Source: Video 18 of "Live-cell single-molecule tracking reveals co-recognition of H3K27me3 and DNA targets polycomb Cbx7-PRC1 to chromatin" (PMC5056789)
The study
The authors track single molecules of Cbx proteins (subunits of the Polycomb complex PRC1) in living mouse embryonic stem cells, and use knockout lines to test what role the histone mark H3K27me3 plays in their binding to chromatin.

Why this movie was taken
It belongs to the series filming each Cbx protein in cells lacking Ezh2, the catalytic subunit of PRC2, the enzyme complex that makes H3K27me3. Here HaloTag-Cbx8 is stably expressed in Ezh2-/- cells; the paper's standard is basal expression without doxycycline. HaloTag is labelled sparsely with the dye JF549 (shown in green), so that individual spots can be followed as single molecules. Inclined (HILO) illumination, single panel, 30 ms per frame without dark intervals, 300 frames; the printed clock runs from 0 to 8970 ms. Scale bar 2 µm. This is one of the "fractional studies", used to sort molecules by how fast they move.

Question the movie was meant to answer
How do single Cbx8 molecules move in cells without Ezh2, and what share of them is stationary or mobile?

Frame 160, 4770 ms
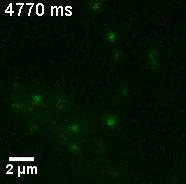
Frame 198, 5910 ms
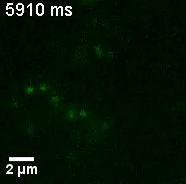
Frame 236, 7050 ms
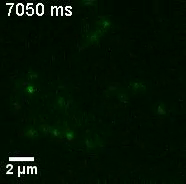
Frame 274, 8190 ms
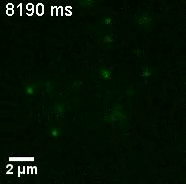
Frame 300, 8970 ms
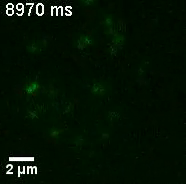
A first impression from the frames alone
One small chromatin neighbourhood seems to keep a Cbx8 for the last 2.3 s, perhaps through successive molecules. In every sampled frame from 6660 to 8970 ms (10 of 10: 223, 231, 236, 240, 248, 257, 265, 274, 282/291, 300 and similar) a spot lies within roughly 0.5 µm of the same point, and several times within about 0.1 µm of it. The earlier notes describe separate short contacts here. They also record spots at 8310 and 8460 ms that differ by about 1.4 µm, so a single unbroken hold is unlikely. With about 9 visible molecules spread over tens of square micrometres, a random spot should fall this close in only a minority of frames. The site could be a local cluster of Cbx8 targets that releases and recaptures molecules, or one loosely tethered molecule. If it is a hub, it persists without Ezh2-made H3K27me3. Ezh1 methylation, DNA contacts or PRC1 partners are possible causes. The site was picked after viewing, and consecutive frames are not independent.

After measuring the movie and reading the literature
One roaming Cbx8 molecule lingers, probably not a hub
A spot does stay near one place in the nucleus for the last 2.3 seconds of this one movie, but it is most likely a single Cbx8 molecule making short stops and hops within a patch about 1 µm wide, with no evidence for a site that captures one molecule after another.

What cannot be shown comes first. With one colour and 30 ms frames, molecular identity is inferred. Linking spots at up to 0.64 µm per step gives one track through frames 207-300, but at 0.5 µm it breaks into 4 and at 0.4 µm into 8. This is one site in one movie.

The observation stands. A spot lies within about 0.5 µm of the point in 11 of 11 sampled frames, and in 81% of all 78 frames, against a median of 5% at random points. The held molecule shows no drift over the same frames.

The hub reading is not supported. In a hub, arriving molecules should be seen near the occupant. Another spot was within 0.64 µm in 1 of 77 frames, 0.013 per frame against 0.17 expected from mean density. The site was little used before (3-15% of frames), and slow tracks in this movie return to old places less often than chance (5 pairs against 11.4). The same measure gives a modest excess in Videos 22 and 13 and none in Videos 1, 2 and 7, uncorrected for six tests.

The simplest account is one molecule that came from above, reached the point at 219-220 and stayed nearby. It stopped for ten frames, 230-239 (spread 0.04 µm), and elsewhere mixed short steps with a few hops: the median step is 0.116 µm against 0.181 for one Brownian speed, and 7 steps exceed 0.4 µm against 2.4 expected. Its mean D, 0.39 µm²/s, matches the paper's intermediate Cbx8 class in these cells, 0.38, which the authors call non-specific interaction or confined movement. The same laboratory later reported confined diffusion of Cbx7. Little is new beyond one example.

Several results weigh against it. Speed and brightness change near frame 262 as a neighbour passes, so one swap is possible. The MSD of the whole stay levels off, but that of frames 219-246 does not, and back-stepping is absent. Freely moving simulated molecules produce such a confined track in 1/40, 0/40 and 4/40 movies, and the site was picked after viewing.

Cause is untested. DNA contacts, PRC1 partners and geometry remain open, and residual H3K27me3 persists through Ezh1, so the stay cannot show independence from H3K27me3. Two roaming, restricted tracks in wild-type Video 7 and a weak one in Video 22 show only that similar motion can occur with Ezh2 present.

Verdict: real observation; hub reading unsupported, about 10% likely; one loosely retained molecule about 70%.

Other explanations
(1) Hub with successive molecules, about 10%. For: occupancy 81% against 5% median; tighter linking breaks the chain. Against: nearby spots rarer than average (1 of 77 frames), earlier use 3-15%, and V18 has fewer slow-track returns than chance (5 vs 11.4). A hub that swaps molecules within a frame or two is not excluded.
(2) One swap with a passing neighbour at 261-263, about 20%. For: change in D and brightness. Against: keeping identity is the shorter link (about 0.3 vs 0.7 µm), and both spots are seen before and after.
(3) Confinement by chance of a free molecule picked after viewing: cannot be excluded (about 30% for the confinement, compatible with one molecule). Single free track: p 0.0009-0.004. Whole simulated movies contain one in 1/40, 0/40 and 4/40; the 4/40 case has density 13 per frame, nearest the movie-wide 13.4. Bleaching not modelled. Steps are not those of one free speed.
(4) Geometric trapping beside a signal-poor area: not tested at fine scale.
(5) Drift or static artefact: against, held molecule MSD 0.004-0.011 µm² in the same frames.

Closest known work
Nearest: PMC5970213 (same lab 2018, opened by passages): Cbx7 in mES cells, about 40% in confined diffusion; confined D 0.32-0.77 µm²/s; search by repeated non-specific trials. Same kind of motion; differs in protein and is ensemble-fitted. Left as new: only one Cbx8 example of stops and hops in one place, in Ezh2-/- cells.
PMC5056789 (source, opened): intermediate class of equal D, no single-track analysis.
PMC7873255 (opened by passages): PRC1 about 20% bound, about 100 Polycomb bodies; no single roaming track.
PMC4095940 (opened by passages): local exploration by P-TEFb; c-Myc confined under 300 nm.
PMC10575952 (opened by passages): p53 compact sampling; mentions guided exploration by CTCF and Cbx2. Our track lacks clear back-stepping.
PMC6411926 (opened by passages): CBX8 chromodomain binds DNA and H3K27me3, a possible cause.

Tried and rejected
Against my own reading: link radius breaks the track; swap near 262 possible; MSD of 219-246 does not plateau and back-stepping is absent; chance confinement in up to 4/40 simulated movies; free D 0.1 with 0.08 µm error gives p 0.26, though that error exceeds the held molecule's; recapture pairs exceed chance in Videos 22 and 13. First version of the recapture test was positive even for H2A (31 vs 8.9, p 0.003; V7 33 vs 10.9), partly from broken tracks and partly from its null, so I replaced it with gaps of at least 15 frames and a null drawn from all localisations. Removing the 0.64 µm track is partly circular and is not used alone. Drift and duplicates: none.

